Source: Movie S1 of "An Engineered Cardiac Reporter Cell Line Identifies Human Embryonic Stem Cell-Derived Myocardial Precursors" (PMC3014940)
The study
The authors put GFP under a mouse α-myosin heavy chain (αMHC) promoter fragment in the H9 human embryonic stem cell line, using a lentiviral vector, differentiate the cells as embryoid bodies, and test which cells switch the reporter on and what those cells become.

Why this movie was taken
It is part of following the fate of reporter-positive cells. Embryoid bodies were differentiated for 8 days, dissociated to single cells and sorted for GFP; the GFP+ cells were re-cultured under differentiation conditions (the methods give a medium with the ROCK inhibitor Y-27632) for 6 more days, to day 14, and filmed live in the dish. Single panel, greyscale phase contrast, 10X; no fluorescence is shown, so GFP is not visible here. 56 frames; frame interval and playback speed are not stated, and there is no clock or scale bar in the frames shown. A companion movie shows a culture under the same conditions at 4X.

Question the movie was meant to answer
What do the sorted, re-cultured cells look like at day 14, and is there any movement in the culture; if so, where and with what pattern in time?

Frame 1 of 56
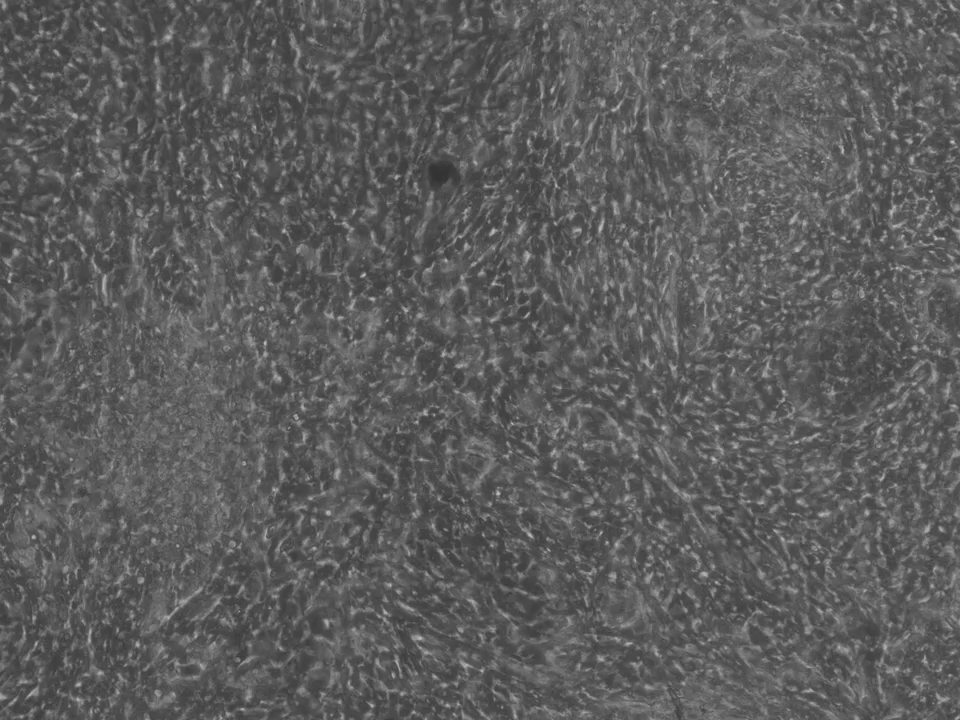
The dish holds descendants of human embryonic stem cells that had switched on a cardiac promoter by day 8 and were sorted on that basis. αMHC is a motor protein of the heart's sarcomeres, so its promoter should mark cells committed to, or entering, the cardiac muscle lineage, although a mouse fragment delivered by lentivirus could also be active in less restricted progenitors. In a working cardiomyocyte, an action potential lets calcium in, the sarcoplasmic reticulum releases more, and myosin pulls on actin; gap junctions pass the excitation on, so coupled cells shorten together. Movement is therefore a functional test that promoter activity alone cannot supply.

Six days after sorting, the cells have re-formed a confluent, probably multilayered sheet, so they survived dissociation, reattached and spread, and probably also divided. Many are elongated and lie parallel in swirling tracts, as crowded spindle-shaped cells do when they align with their neighbours. Elsewhere, as in the close-up, a finely granular patch with indistinct cell borders interrupts this pattern, perhaps where cells are piled more thickly. Phase contrast shows no sarcomeres at this scale, and aligned spindle cells could equally be fibroblast-like or smooth muscle. One frame cannot show contraction; the following frames must reveal whether any region shortens and relaxes, and whether it repeats.

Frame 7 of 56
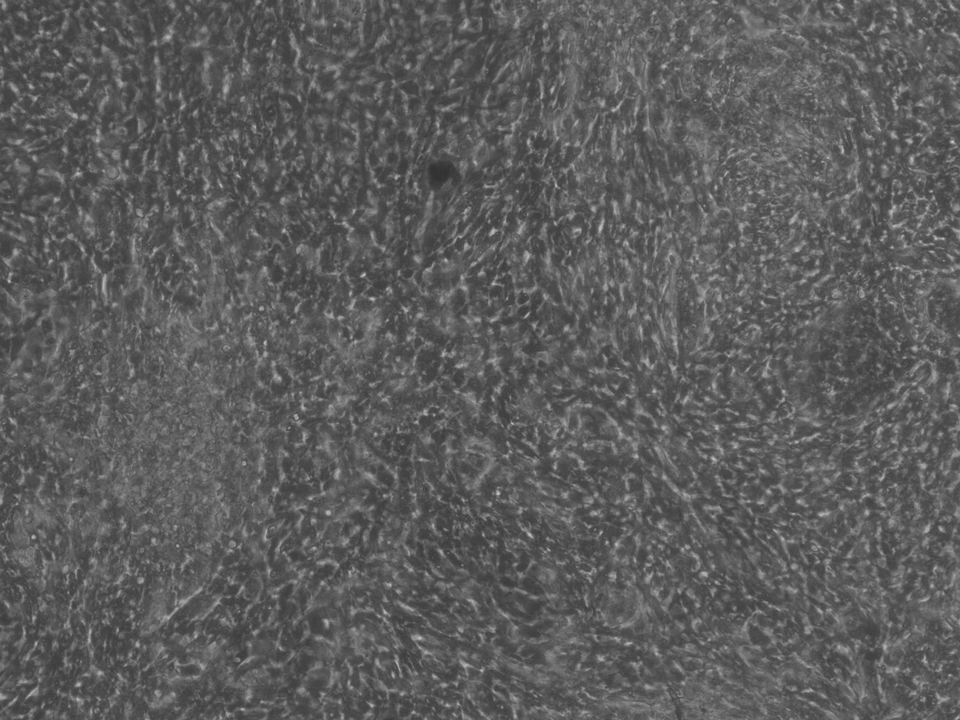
The sheet is mechanically quiet over these seven frames. Neither the aligned tracts nor the granular patches shorten and recover, and any differences, even around the dense, darker patch bordered by curving cells, stay within frame-to-frame flicker. No cell visibly migrates, rounds up or divides, which fits a recording lasting seconds rather than hours, although the frame interval is not given.

If cardiomyocytes are present, this could be the rest between beats, when calcium has been pumped back into the sarcoplasmic reticulum and out of the cell, and troponin–tropomyosin keeps myosin off actin. Stem-cell-derived cardiomyocytes often beat spontaneously but slowly, so a short pause is not evidence against them. The same stillness would be expected if these cells are immature, have lost excitability, or have become smooth muscle or fibroblast-like cells, whose contraction is typically slow and sustained. This interval cannot separate those possibilities.

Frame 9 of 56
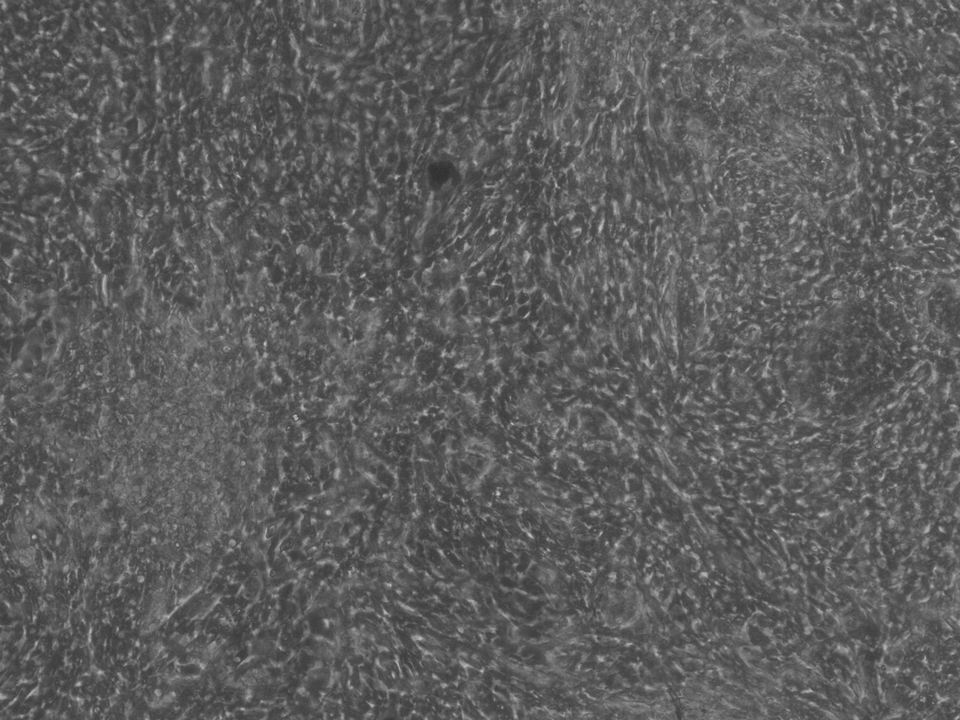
Several parts of the sheet contract and relax together, the first sign here that some sorted cells have working contractile machinery. In frame 8 the finely granular patch tightens: cells and small bodies above it move down, those on its left move right and those below move up, and its area falls by about a tenth. At the same moment cells beside the finely textured area across the sheet are pulled toward a second site at the edge of the view, and cells in the far corner, beyond the dense dark patch, converge on a third. By frame 9 each is almost back where it was. Because the displacements point toward separate centres and reverse, while cells between them barely move, this is local shortening, not stage drift or a focus change.

Underneath, an action potential probably raised calcium in each site, freeing actin for myosin, and calcium removal with elastic recoil restored its length. Shortening at distant sites within one frame suggests that excitation is shared through gap junctions, though a wave would be unresolved at this sampling. A brief twitch favours cardiomyocytes over the slow, sustained contraction of smooth muscle or fibroblasts, and makes the earlier stillness probably rest. One twitch does not establish rhythm, and the quiet cells between sites may be immature, non-muscle or passively tethered.

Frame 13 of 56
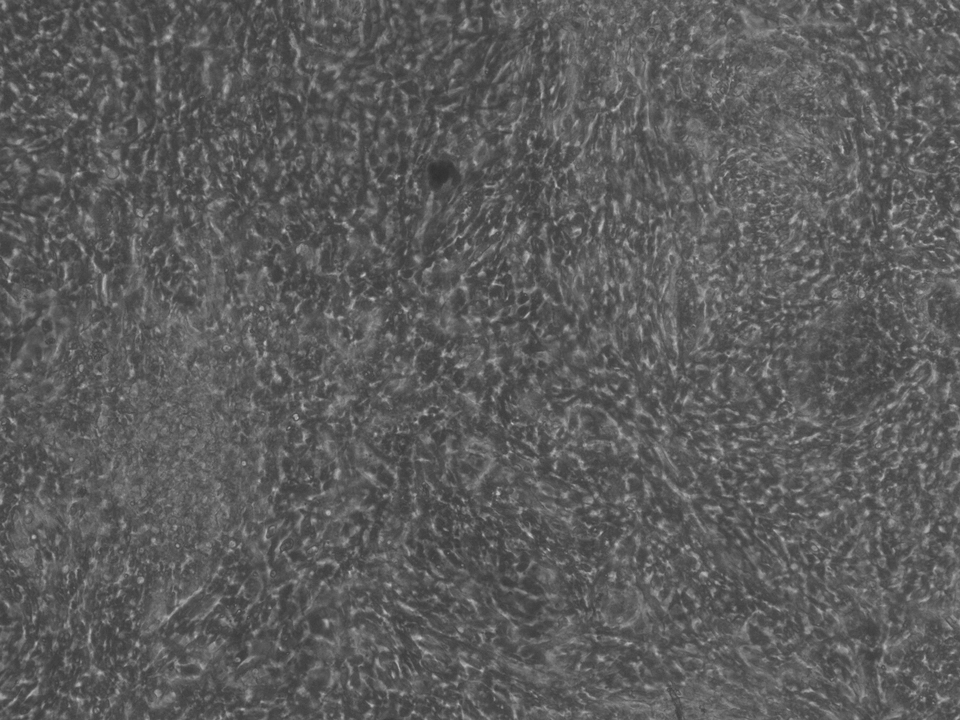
The contractile sites are all at rest again. The cells around the granular patch recovered nearly nine-tenths of their inward movement by frame 9 and almost all of it by frame 10; they then hold their places through frame 13, with no after-contraction. The second site beside the textured area and the third in the far corner recover on the same schedule. Contraction and most of the recovery took only a couple of frames, and the quiet spell is already longer, so these cells spend more time relaxed than shortened. That further favours a cardiac-type twitch over sustained non-muscle tension.

Underneath, calcium has probably been returned to the sarcoplasmic reticulum and pumped out of the cells, while pacemaker-like cells may be slowly depolarising toward threshold; neither can be seen here. No delayed shortening appears in the aligned tracts between the sites. Those cells may conduct without contracting, or simply be tugged by their neighbours. With only one beat recorded, rhythm remains untested.

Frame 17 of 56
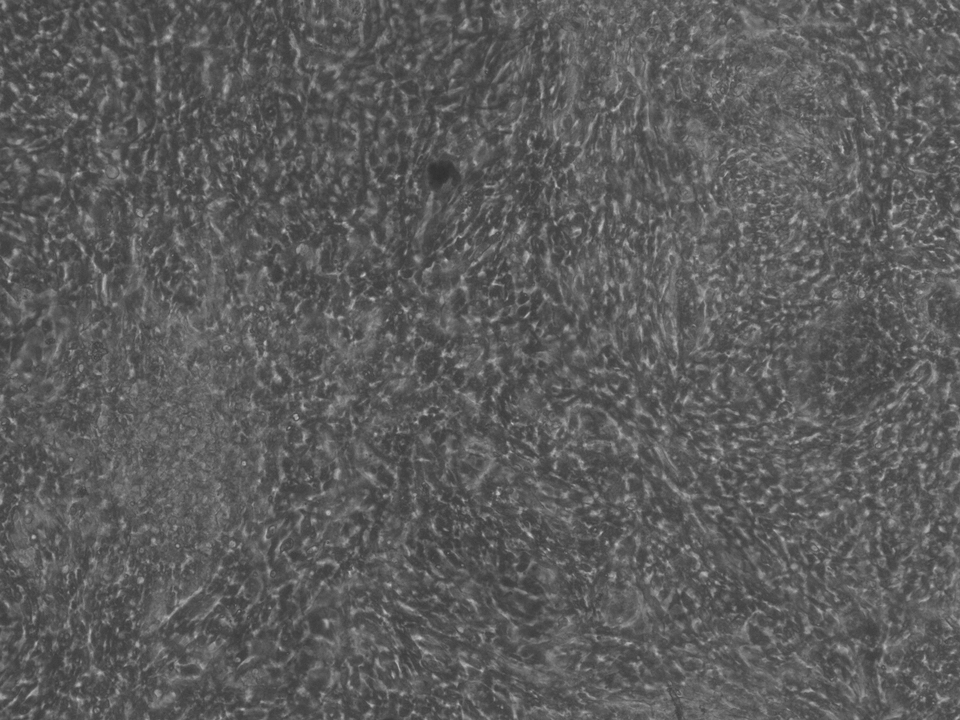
The contractile patch stays relaxed and no second beat occurs. The small bodies and cells around its margin, which were pulled inward during the twitch, hold their resting positions through frame 17, and the surrounding aligned tracts are equally still. The sheet also shows no creeping tension or slow drift, so the patch appears to have returned to a stable resting length.

Nine frames have now passed since the contraction in frame 8, so if the patch beats regularly, its cycle is longer than this, unless a very brief twitch fell between frames. Slow firing would fit sparse or immature pacemaker-like cells that take a long time to depolarise to threshold, but that is a guess, since neither voltage nor calcium is visible. Irregular firing, or a single triggered contraction, remains equally possible until another beat appears.

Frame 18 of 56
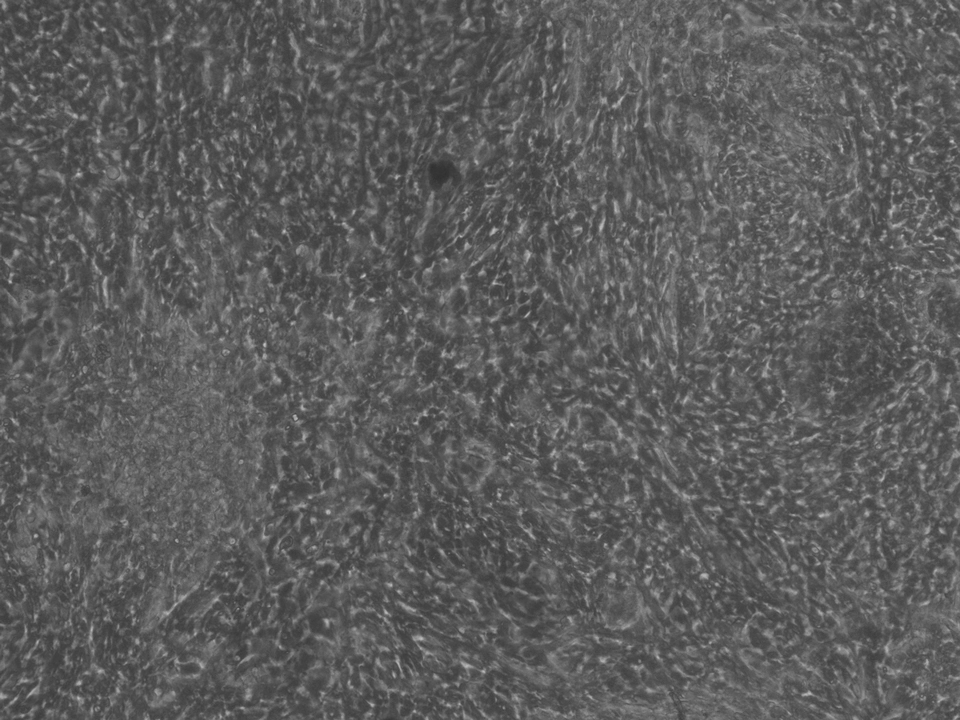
The contractile patch fires again, so the first twitch was not a one-off. By frame 18 the small bodies and cells above it have shifted down, those below have shifted up, and those on its left have moved right, while cells a short distance to its right barely move. The convergence matches frame 8, so the same cells probably shorten each time, pulling their passive neighbours inward. The second site, beside the finely textured area, and the third, in the far corner beyond the dense patch, also converge again on the same centres.

The sites are not caught at the same stage. The granular patch has reached only about three-fifths of its first-beat displacement, against about nine-tenths in the far corner, so excitation may have reached the corner sooner, although different twitch speeds could do the same. The two contractions are ten frames apart, with stillness for most of the gap. This fits a spontaneous pacemaker slowly reaching threshold, although one interval cannot establish regularity. Relaxation from this beat has yet to be seen.

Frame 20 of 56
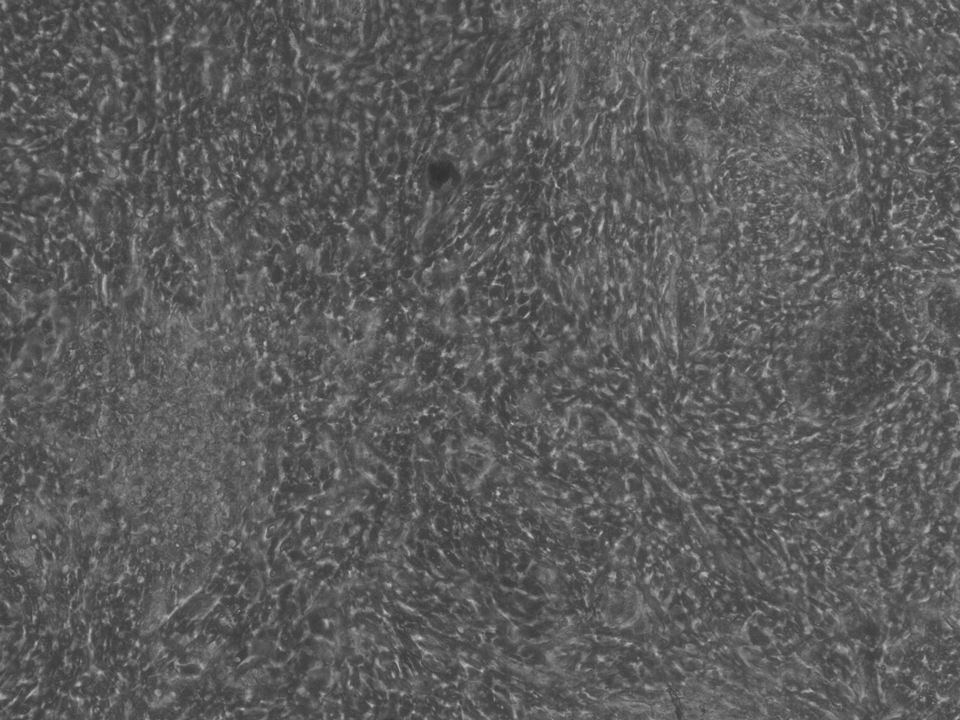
The contractile patch relaxes, completing its second beat. The cells and small bodies around it are still drawn inward in frame 19, much as in frame 18. By frame 20 those above have moved back up, those below back down and those on the left outward, so most of the recovery takes about one frame. The patch was caught at about three-fifths of its first-beat displacement in both frames, so these probably fall on either side of the peak. Its longer appearance therefore reflects sampling and does not show a stronger or longer contraction.

The other sites run ahead of it. Between frames 18 and 19 the site beside the finely textured area and the one in the far corner each lose about half of their inward movement, while the patch loses little; all are nearly at rest by frame 20. The patch is therefore the later one in this beat, as its lag in frame 18 suggested. A small, consistent lag fits excitation travelling between electrically coupled sites, although slower relaxation in the patch would look similar. In each site calcium is probably being cleared across many cells together, letting actin and myosin disengage and the stretched surroundings recoil.

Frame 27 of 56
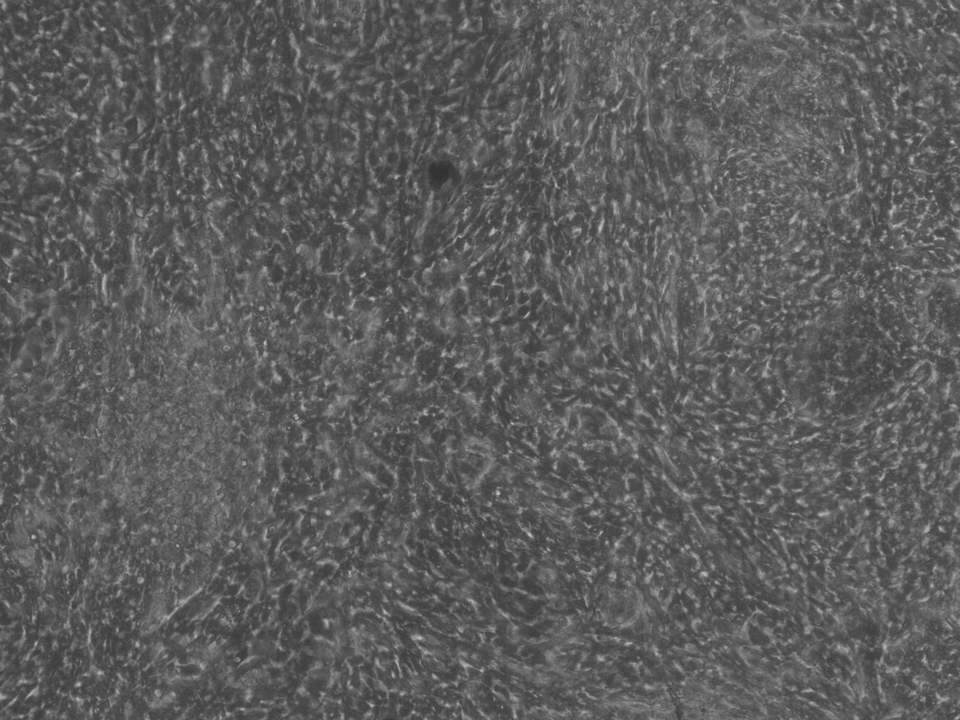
The contractile patch rests after its second beat. The small bodies and cells around its margin stay at their relaxed positions through frame 27, with no convergence like that in frames 8 and 18, and the aligned tracts are equally still. The patch therefore returns to the same resting length after each beat, with no residual tension or early after-contraction in the frames examined.

The finely textured area on the opposite side of the sheet shows no clear movement either. Shared quiet is compatible with electrical coupling to the patch, but stillness cannot test it.

The first two beats began ten frames apart, and this pause has reached nine frames after the second onset. If slow spontaneous depolarisation in pacemaker-like cells sets a steady rhythm, the next contraction should begin near frame 28. A much later beat would instead point to irregular firing, so regularity remains unproven.

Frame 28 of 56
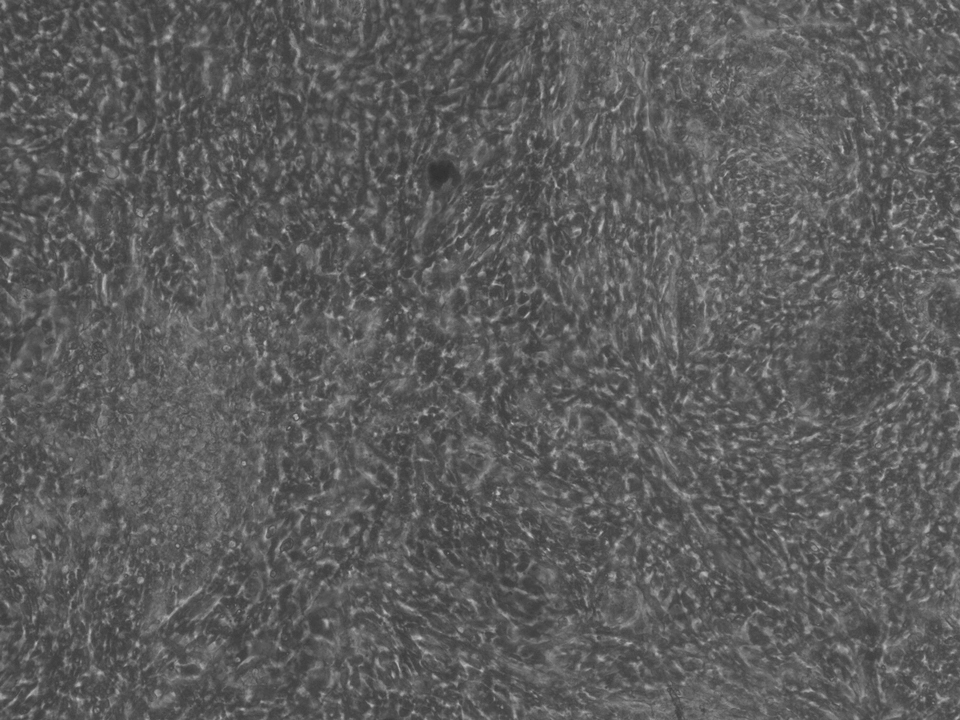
The contractile patch has not begun its third beat. The small bodies and cells around its margin keep their resting positions through frame 28, without the inward convergence seen in frames 8 and 18. The sites beside the finely textured area and in the far corner are just as still, with no pull toward their centres. Cells at all three sites are therefore probably still in diastole, with calcium low and any pacemaker-like cells perhaps still drifting toward threshold.

Because none of the sites has moved ahead of the others, this frame gives no clue to which will lead, or whether a leader exists. It does show that no site fires an extra beat of its own during the shared pause.

The earlier expectation of a beat near frame 28 was too exact: each onset is known only to about one frame, and natural cycles vary. A contraction in the next frame or two would still fit a nearly regular rhythm.

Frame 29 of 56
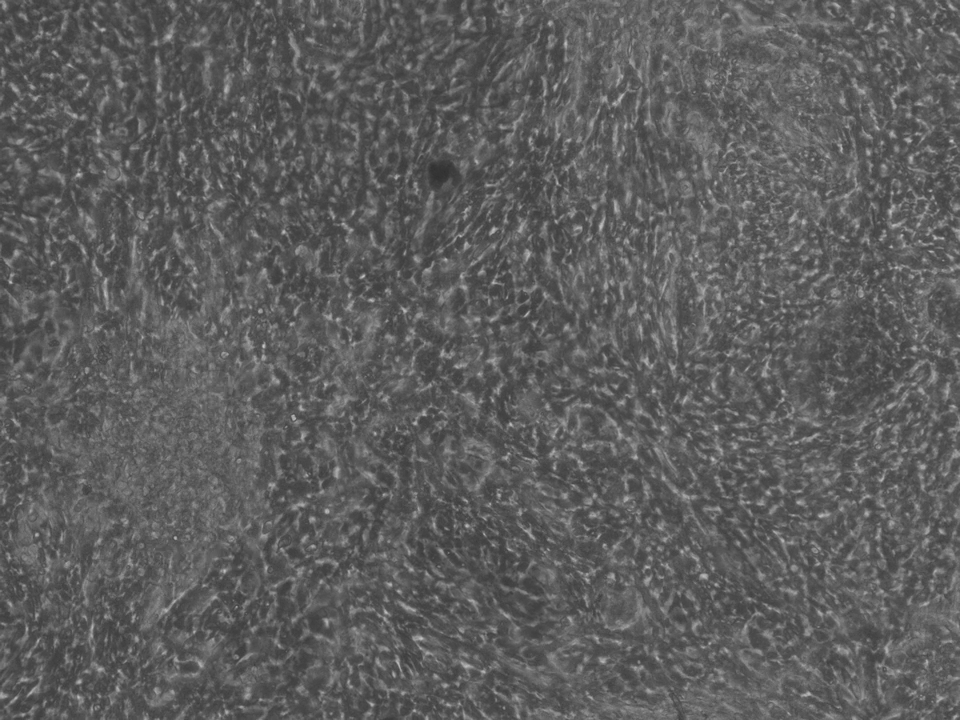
The contractile sites begin a third beat, about one frame later than a strict ten-frame rhythm would predict. Between frames 28 and 29 small bodies above the granular patch move down, those below move up, and those on its left move right. Bodies on its right edge also shift slightly left, so the patch shortens from all sides, its area falling by about a tenth, while cells farther right barely move.

The same frame catches strong shortening elsewhere. Spindle cells beside the finely textured area are drawn toward the second site at the edge of the view, carrying part of the textured area with them, and cells in the far corner close on the third. Tracts along the edge near that corner are pulled toward a point out of view, so another site probably lies there.

Onsets are now near frames 8, 18 and 29. Two gaps of roughly ten and eleven frames argue against random twitching and fit a spontaneous pacemaker with ordinary cycle variation. Three shared beats make electrical coupling between the sites the likeliest reading, since independent pacemakers would be expected to drift apart, although mechanical pulling could help to hold them together. Which site leads cannot be told, because all were caught strongly shortened at once.

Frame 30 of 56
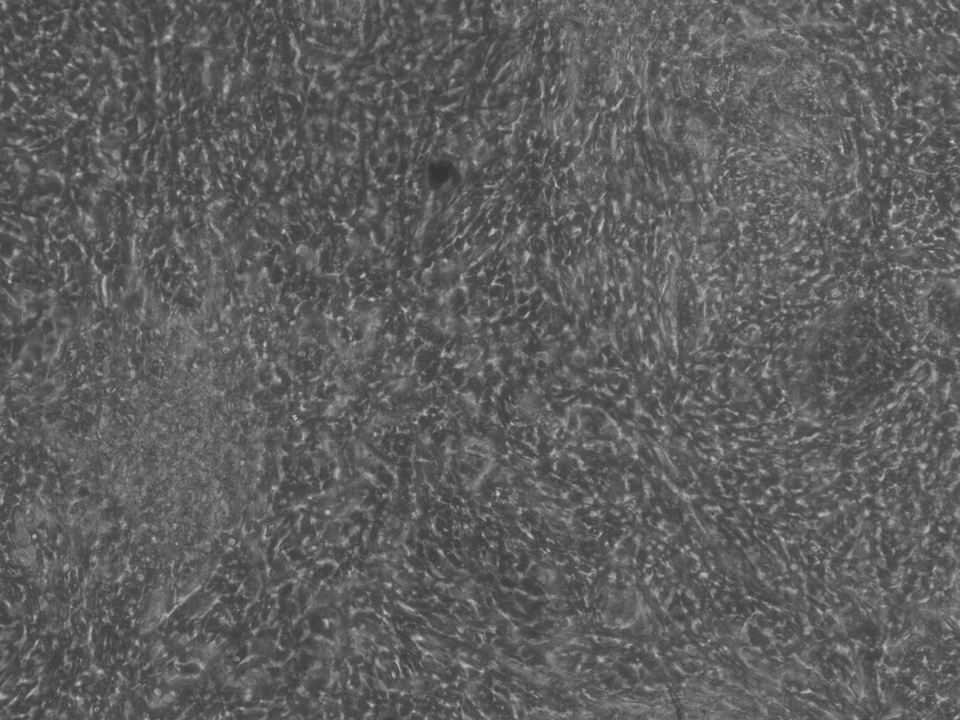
The contractile patch relaxes, ending most of its third beat within about one frame. Small bodies above it move back up, those below move down, those on its left move outward to the left, and a body on its right margin moves right, reversing the pull of frame 29 on every side. Cells farther to the right hardly move, so the release is as local as the shortening was. About three-tenths of the patch's inward movement remains, whereas the site beside the textured area and the one in the far corner have only a fifth or less left. The patch is again slightly behind, as in the second beat.

Beats one and three were caught strongly contracted in a single frame and beat two in two. If the twitches are alike, each lasts roughly one to two frames of a ten- to eleven-frame cycle, which supports the view that the second beat only looked longer because of sampling. Brief shortening with a long rest is typical of cardiac muscle: calcium is probably pumped back into the sarcoplasmic reticulum and out of the cells, myosin lets go of actin, and the stretched surroundings recoil.

